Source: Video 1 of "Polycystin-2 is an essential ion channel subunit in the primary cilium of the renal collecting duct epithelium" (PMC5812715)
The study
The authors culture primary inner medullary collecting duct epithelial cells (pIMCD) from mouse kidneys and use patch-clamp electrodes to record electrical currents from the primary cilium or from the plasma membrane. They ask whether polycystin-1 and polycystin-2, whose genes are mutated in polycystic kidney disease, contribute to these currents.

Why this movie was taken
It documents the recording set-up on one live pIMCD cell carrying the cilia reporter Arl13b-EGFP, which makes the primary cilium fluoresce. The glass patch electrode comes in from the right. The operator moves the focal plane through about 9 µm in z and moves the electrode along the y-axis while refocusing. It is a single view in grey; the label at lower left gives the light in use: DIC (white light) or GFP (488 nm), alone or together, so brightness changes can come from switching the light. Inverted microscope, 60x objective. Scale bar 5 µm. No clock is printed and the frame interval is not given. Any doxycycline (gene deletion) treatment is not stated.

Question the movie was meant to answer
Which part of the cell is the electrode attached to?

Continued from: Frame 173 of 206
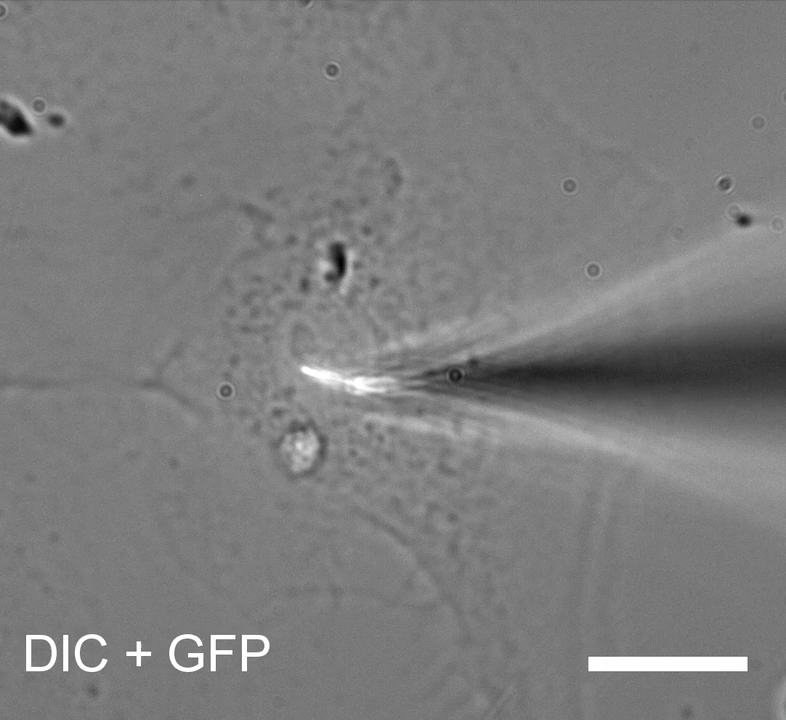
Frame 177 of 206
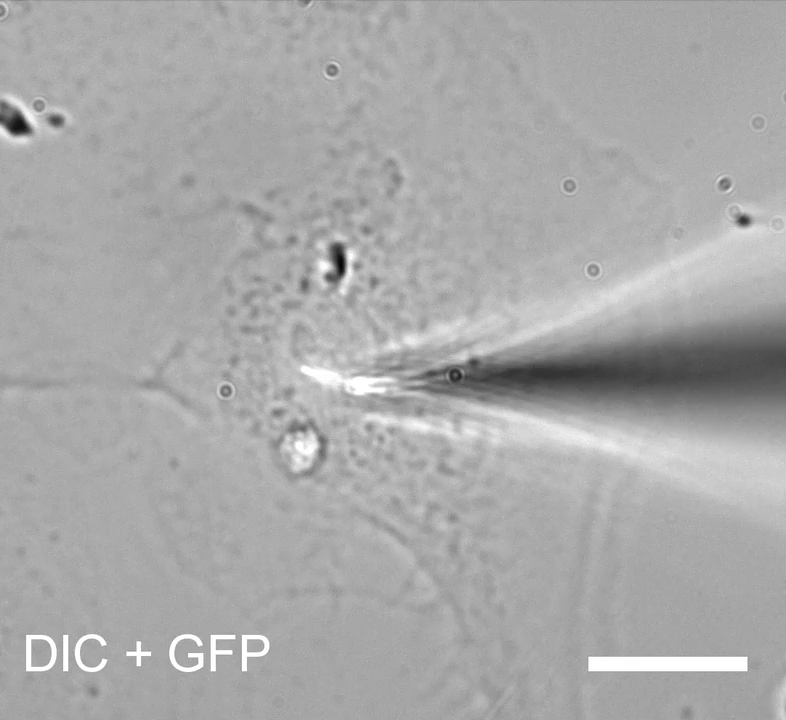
The cilium and its cell are holding still. The base, the bend and the line of the captured segment are unchanged between these two successive images, as are the cytoplasmic granules and three-way junction. With the electrode stationary, the rod neither slides out nor springs back, so the hold at the glass and the basal anchor still balance the elastic pull of the bent axoneme.

The whole field brightens, cell-free glass included, because the white light is still coming up. The brighter cilium and round body therefore do not report Arl13b arriving or any cellular response. The Arl13b-EGFP rod even stands out slightly less against the cell near its base, as a rising background would cause.

The electrode's mouth remains out of focus, so this interval adds a little evidence for a stable hold but none about how much cilium is inside or whether the seal is electrically tight.

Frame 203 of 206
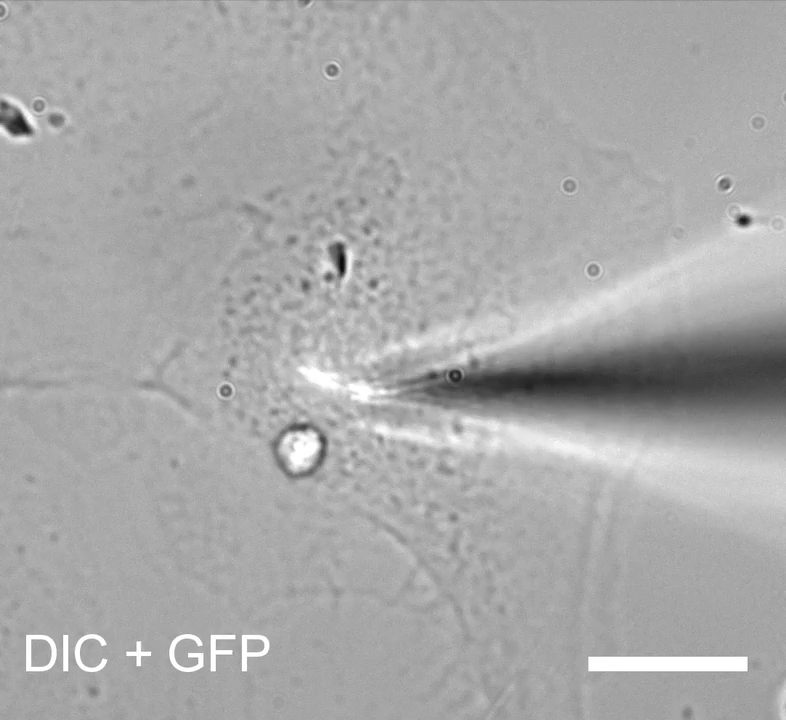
The electrode is holding the outer part of the cilium above the cell, and the focal sweep now separates the layers. The cell is unchanged at first; then focus rises, the glass rim sharpens and the cytoplasmic granules and cell borders blur. The exposed Arl13b-EGFP rod runs about 1.4 µm from its cell-side end to the rim, thinning and fading most at that end. As focus drops, the rod sharpens before the granules, so it slopes up from near the apical surface to the raised tip.

The bend sits at the rim, so about half of the roughly 3 µm cilium is probably inside in this position. At the lowest plane even the cell-side end blurs, so the "base" I tracked lies slightly above the granules and the basal body itself remains unresolved.

The electrode drifts sideways by about 0.2 µm over the interval, and the cilium stays continuous with the rim while the cell does not move. Hold and anchor therefore persist, although this drift is too small, and too mixed with refocusing, to add a strong test. The images support attachment to the cilium rather than the apical membrane, but only electrical recording can show whether the seal is tight.

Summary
The collecting-duct cell carries one primary cilium, a microtubule axoneme inside a membrane sleeve rich in Arl13b. No clock is given and each image is repeated for three or four frames, so times are frame numbers. Under DIC alone only a faint, unidentified streak lay ahead of the tip (frame 1). Arl13b-EGFP then revealed the cilium (by frame 27), and refocusing showed about 3 µm of continuous rod above the granular cytoplasm (frame 45). Between frames 45 and 98 the electrode moved sideways, reaching about 1.4 µm in its main sweep. The outer cilium followed while its cell-side end stayed in place, presumably anchored by the basal body. Reporter light alone showed one unbroken, curved rod (frames 102–105). It was carried to and fro over about 2.5 µm, and its outer end drew back by about 0.25 µm at the extremes, so it probably slides slightly in the mouth. It then kept one pose in the last two images under reporter light (to frame 172). With white light back, cilium and electrode were still aligned (frames 173–177), and refocusing placed the cilium above the cell, sloping up to the electrode (to frame 203). The cilium bent without visible breakage or retraction, as an elastic rod held at both ends should.

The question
The electrode is attached to the outer part of the primary cilium, with roughly half of the cilium probably inside the glass, somewhat less at the widest deflection. The movie answers this clearly for location. The strongest evidence is frames 72–98, where the captured end follows the electrode in both directions while the base, cytoplasm and cell borders stay put. Frame 102 traces the rod past the rim, and frames 177–203 separate the raised tip from the cell beneath. The captured length remains uncertain because glass refracts and hides the reporter. The movie cannot show seal tightness, whether the enclosed membrane is ruptured, or which channels carry current.

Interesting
1. The cilium pivots about a nearly fixed base and bends near the rim. The basal anchor may allow rotation while resisting sliding; models of cilia held in an optical trap include rotational stiffness at the basal body (PMC7105448). I am confident of the pivot, but not of its cause, since the basal body is unresolved. Labelling the basal body and axoneme during calibrated deflections would test this.

2. The outer end recedes toward the cell at full deflection and extends again as the cilium straightens (frames 105–139), with little change in total length. The hold therefore probably permits sliding, which would change how much ciliary membrane the electrode encloses. Confidence is moderate, because the glass is dark in these frames and focus also changes. Keeping weak white light on while recording seal resistance during deflection would test it. The broad captured end does not by itself show membrane lifted by suction, since defocus can widen it.

3. Arl13b-EGFP stays concentrated in the cilium through repeated bending, with no obvious glow from the cell body. Ciliary retention may therefore withstand this load. Confidence is moderate that no large spill occurred, but low for small leaks, which display contrast would hide: the cell body is clipped to black here, whereas another movie of this study shows a faint glow there. Photobleaching or photoactivating the reporter before and during bending, with linear intensity measurements, would test retention.

